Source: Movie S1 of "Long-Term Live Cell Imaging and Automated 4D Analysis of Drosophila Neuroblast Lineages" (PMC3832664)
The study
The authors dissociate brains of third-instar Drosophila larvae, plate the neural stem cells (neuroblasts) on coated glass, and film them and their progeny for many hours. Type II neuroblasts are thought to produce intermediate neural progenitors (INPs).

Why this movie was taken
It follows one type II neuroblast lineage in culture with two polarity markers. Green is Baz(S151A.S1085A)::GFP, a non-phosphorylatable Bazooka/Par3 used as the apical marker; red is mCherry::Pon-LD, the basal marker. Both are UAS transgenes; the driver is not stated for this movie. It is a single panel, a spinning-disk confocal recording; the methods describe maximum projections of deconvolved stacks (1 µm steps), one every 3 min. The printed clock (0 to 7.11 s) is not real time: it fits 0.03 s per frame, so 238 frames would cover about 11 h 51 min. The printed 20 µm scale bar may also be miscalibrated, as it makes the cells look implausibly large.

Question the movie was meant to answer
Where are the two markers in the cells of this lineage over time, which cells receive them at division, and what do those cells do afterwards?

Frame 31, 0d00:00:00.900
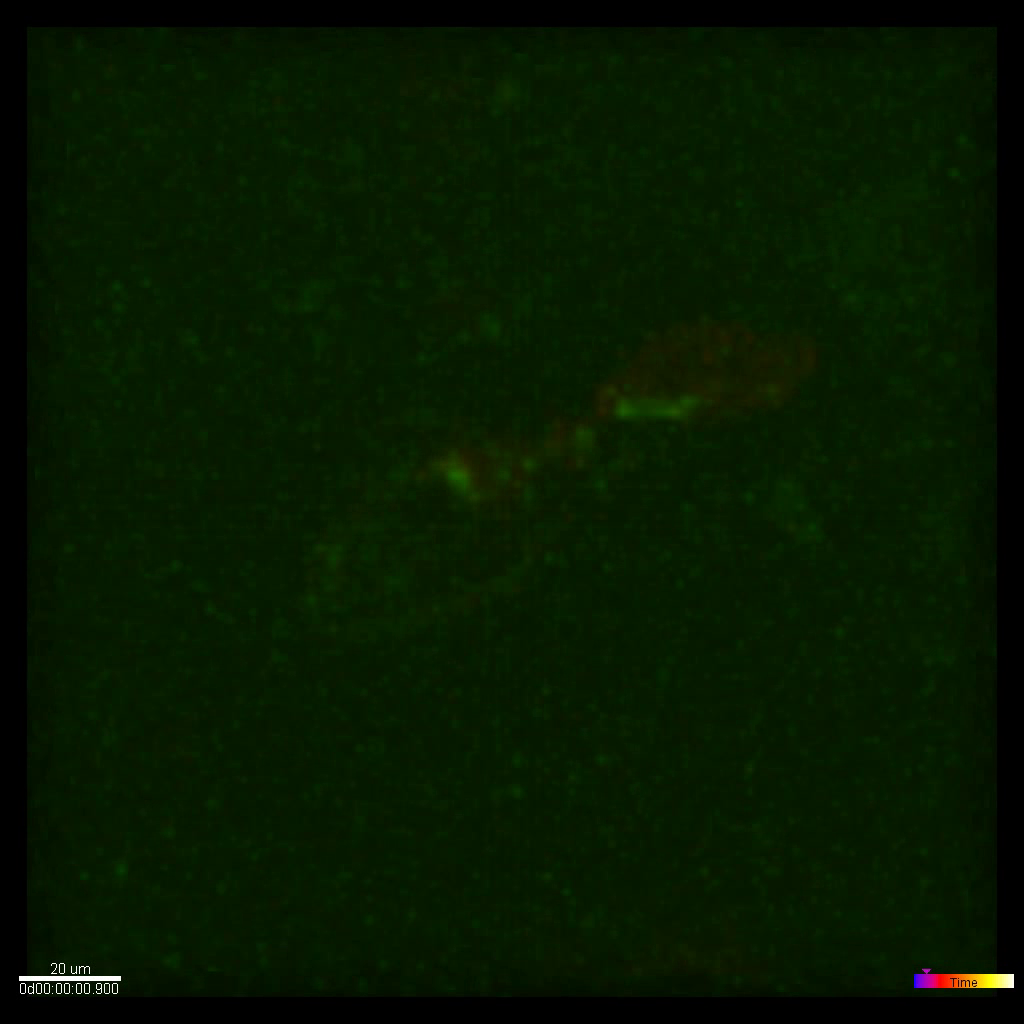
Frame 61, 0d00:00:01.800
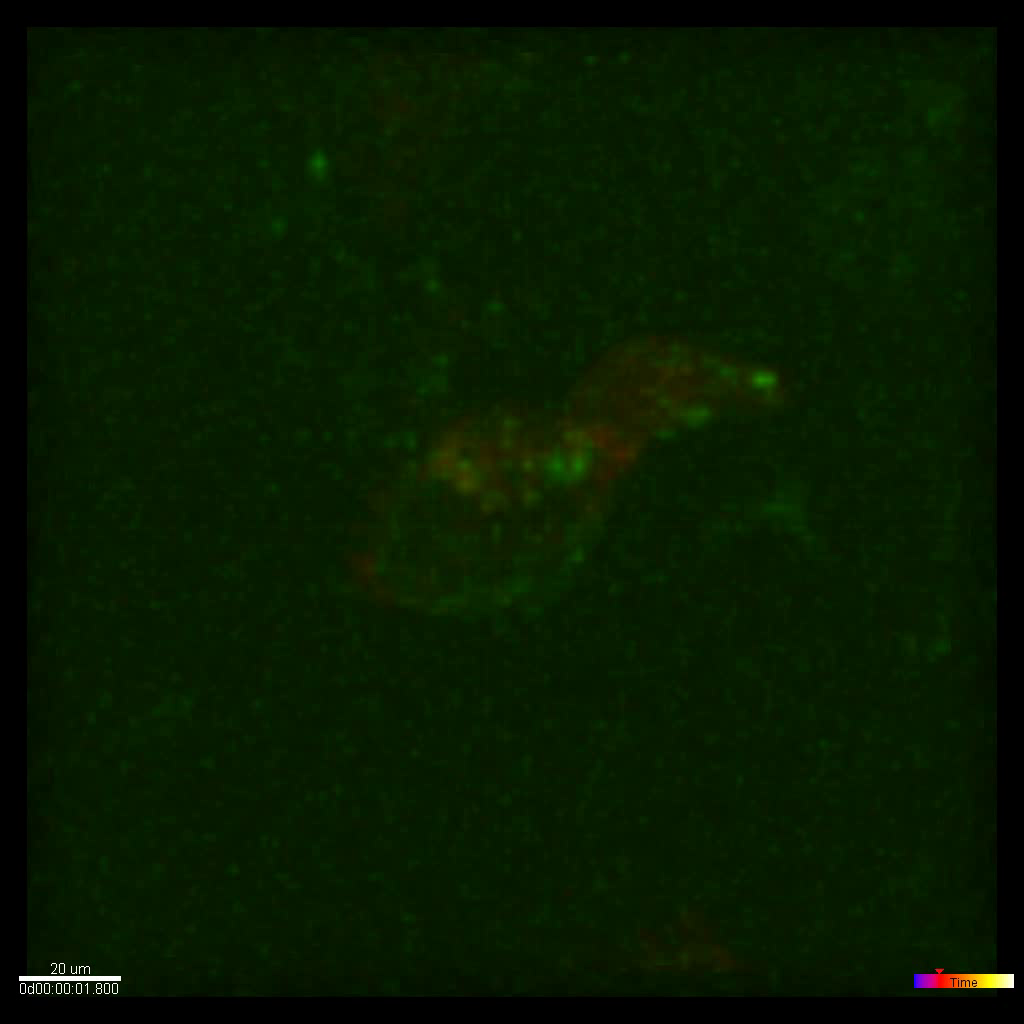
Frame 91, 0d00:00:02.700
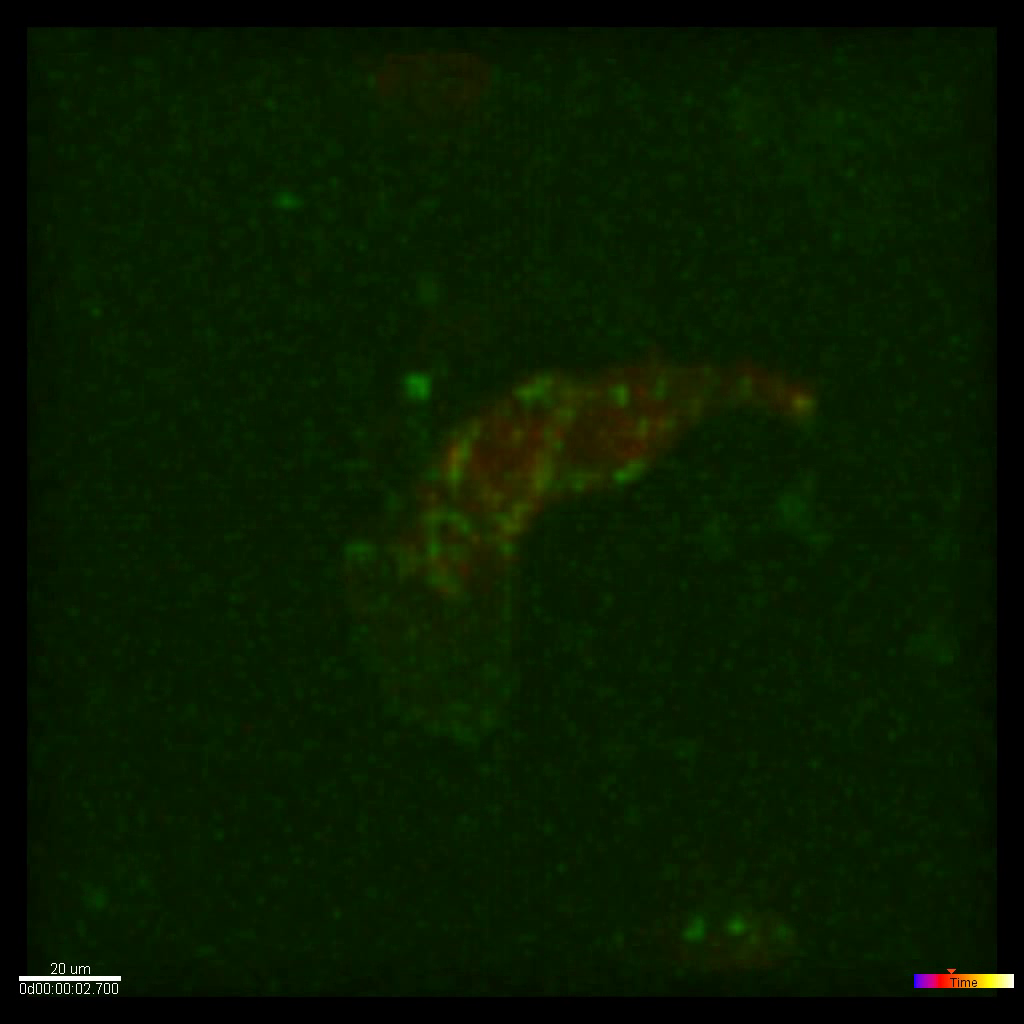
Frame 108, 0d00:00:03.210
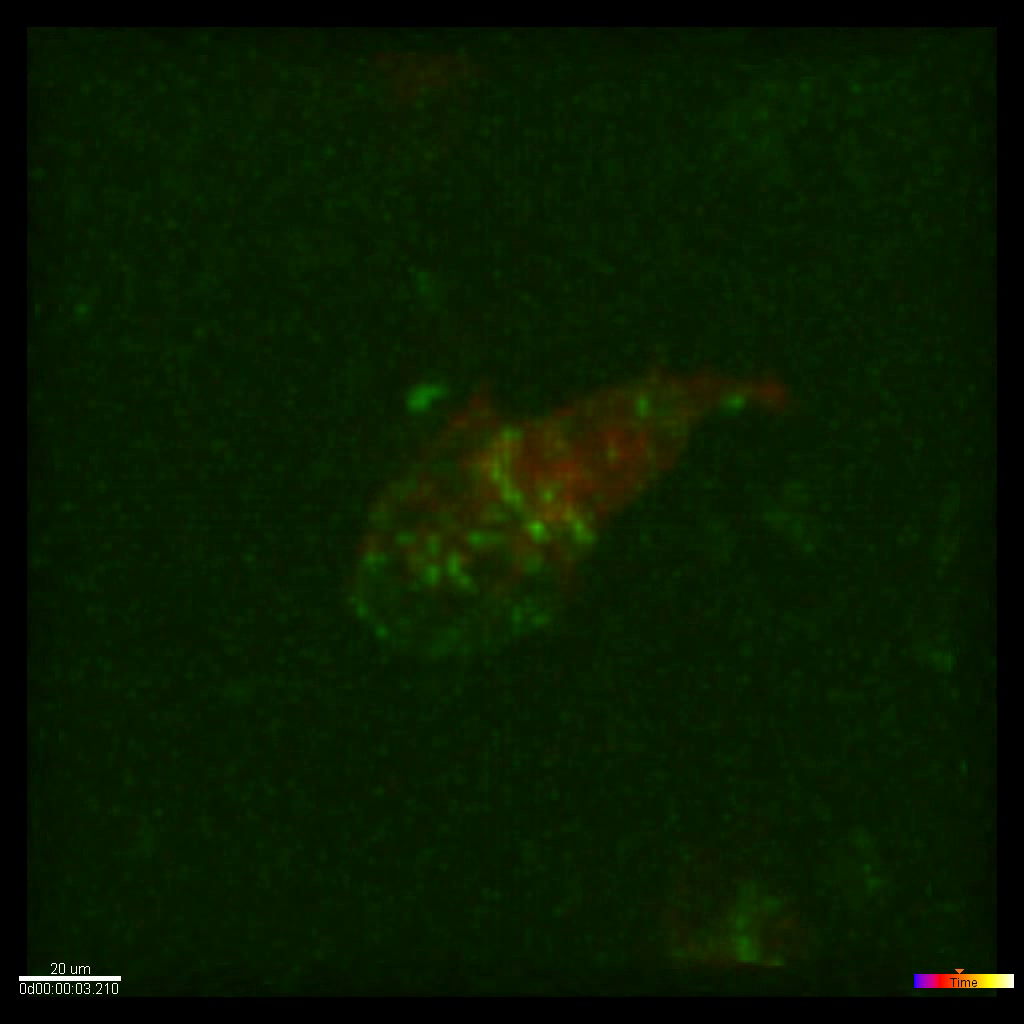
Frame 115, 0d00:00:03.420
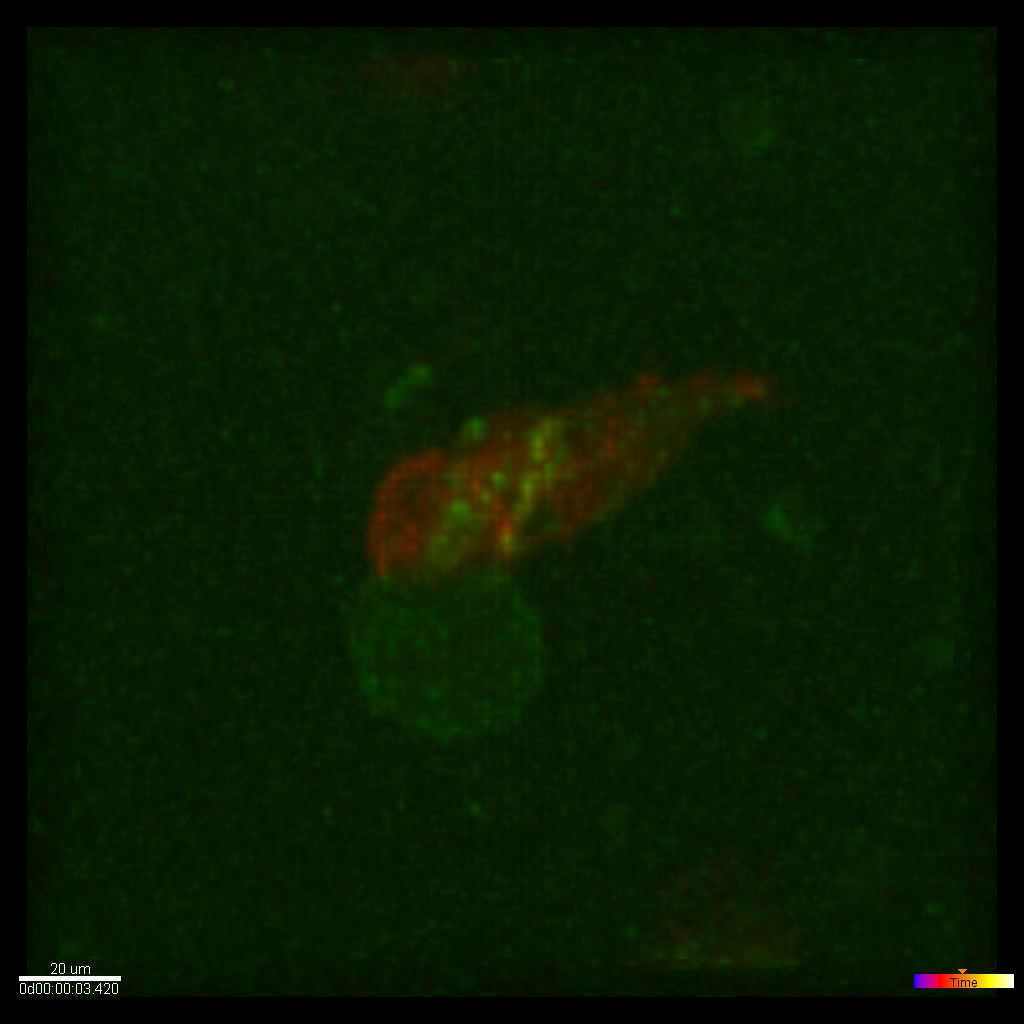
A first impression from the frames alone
Marker handover at the young sister contact: Pon-LD concentrates first, then Baz replaces it. Seen: after several divisions, Pon-LD gathers on the daughter's sister-facing side, then fades as Baz builds up at about the same place. In the first INP division, an intense Pon-LD spot at frame 133 is gone by frame 136, when a Baz line lies on that interface. Similar sequences follow the first three and fifth neuroblast divisions and the INP's second division. Established: Pon and Par proteins normally occupy mutually exclusive cortical domains. Inference: the former cleavage site may pass from a basal-type membrane domain, near the midbody, to a Baz-rich contact, so a new junction would mature through an ordered polarity switch. Projection and Baz overexpression are the main caveats.

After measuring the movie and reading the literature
Pon gathers at new sister contact, Baz overlaps
After each of seven scored divisions in one filmed fly neural stem-cell lineage, the "basal" protein Pon brightened for about 10 minutes on the newborn daughter's side facing its sister, while the "apical" protein Bazooka rose in the same place, overlapping Pon rather than cleanly replacing it.

What could not be tested comes first. These are projections every 3 min of one lineage, with overexpressed Pon-LD and a Baz mutated at two phosphorylation sites. No other movie of the paper carries these markers by caption, the one opened could not serve as a membrane control, and I ran no random-box null. Cause is therefore untested.

A neural stem cell of the fly larva gives Pon to its differentiating daughter and keeps Bazooka (Baz) itself. The first reader saw Pon gather where the daughter touches its sister and then give way to Baz.

The Pon half holds in seven of seven scored divisions (five neuroblast, two INP), including one the reader omitted. Pon there peaks about 7 min after cleavage at 1.45 to 2.7 times its starting value and is half gone by about 11 min. In the first INP division a bright spot comes and goes between frames 131 and 135. In five of seven, Pon fades elsewhere on the daughter meanwhile; in two it hardly does. In the one isolated daughter measured, the patch grew from none to a quarter of the signal and vanished while the total varied by about a fifth, which fits movement but does not prove it.

The Baz half is weaker. Baz rises at the contact in seven of seven, half-way at about 10 min, but clearly above a control area of the same daughter in five. It follows the Pon peak in seven of seven, by less than one frame in four. It is half risen before Pon is half gone in six of seven, so "replaces" is wrong: they overlap. Contacts between daughters gain Baz too. Pon rebounds late after the fourth neuroblast division, and in the second INP division was already high one frame before cleavage, perhaps from crowded neighbours.

I favour two cleavage-timed events sharing a place: Pon concentrates and is released at mitotic exit, and Baz joins new interphase contacts. A causal switch, or brightening by flattened membrane, remains possible.

The paper uses the movie for inheritance only. Figure S1A'' catches the Pon stage and Figure 1H''-I'' show Baz-outlined contacts, uncommented.

The nearest paper opened, Houssin 2021, already has Baz clusters at a fresh sister contact about 10 min after anaphase onset, with Numb absent from them. What is left as new is the short-lived Pon patch facing the sister, and its order relative to Baz, in this one lineage. Older Pon and Numb imaging papers could not be read. Single-plane imaging at 30 s with endogenous tags, a membrane marker and one-sister labelling would decide.

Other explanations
A. Causal polarity switch. For: same place, close timing; aPKC displacing basal proteins is established. Against: Pon loss does not come first in 6/7, so "Pon loss admits Baz" is disfavoured; a Baz/aPKC-led form stays open. Timing correlations are weak (r=0.50 with Pon peak, 0.62 with decay, n=7). About 12%.
B. Par patches carried to the cleavage site by telophase flow (Oon & Prehoda). For: Baz dots near the furrow after cleavage. Against: reported aPKC patches dissipate and were not seen on the basal daughter; here Baz builds over about 10 min and in most divisions persists. About 10%.
C. Projection, flattening or membrane piling near the midbody. For: edge-on membrane looks brighter; membrane tubules exist at the neuroblast/GMC interface, on the neuroblast side; no membrane control was available. Against: Pon falls while the contact remains, and falls elsewhere as the contact brightens in 5/7. About 13%; may inflate amplitude in all seven.
D. Overexpressed Pon-LD and non-phosphorylatable Baz. Cannot be excluded as the reason Baz lines contacts; it bears on whether wild-type proteins do this, not on whether the signals are there.

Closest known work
Nearest: PMC8516416 (Houssin 2021, opened in passages): in sensory organ precursors Baz forms clusters at the new pIIa-pIIb interface about 10 min after anaphase onset; Numb does not colocalise with them and limits their number. Same: Baz assembling at a fresh sister contact on this timescale. Differs: epithelial cells, Notch clusters, no Pon transient in the passages read.
PMC11216751 (opened): Baz puncta and patches at pIIa/pIIb.
PMC6138640 (opened): neuroblast/last-born GMC interface has midbody, Septins, actin, Canoe, tubules; no Pon or Baz build-up there in passages read.
PMC6524966 (opened): Par patches flow to the furrow, then dissipate.
PMC5783611 (opened): Mira basal in telophase, uniform cortical in interphase.
PMC11240559 (review, opened): nothing on Pon at the contact in passages read. PMC5821850 and PMC2516928, Pon papers: post-division terms gave no relevant passage.
Left as new: the brief Pon patch facing the sister, and its order relative to Baz, in this neuroblast/INP lineage.

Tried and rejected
Bleed-through, bleaching, repeated frames: none fits. Strict replacement: contradicted in 6/7. Sister-specific Baz: not supported (control boxes rise equally in NB2 and NB3, and later in INP1). New Pon synthesis: made unlikely in NB1 only. Brightest-pixel offsets inside boxes were noisy (1-122 px) and not relied on. Movie S4 as a membrane control: CD8::GFP is on only in older progeny.

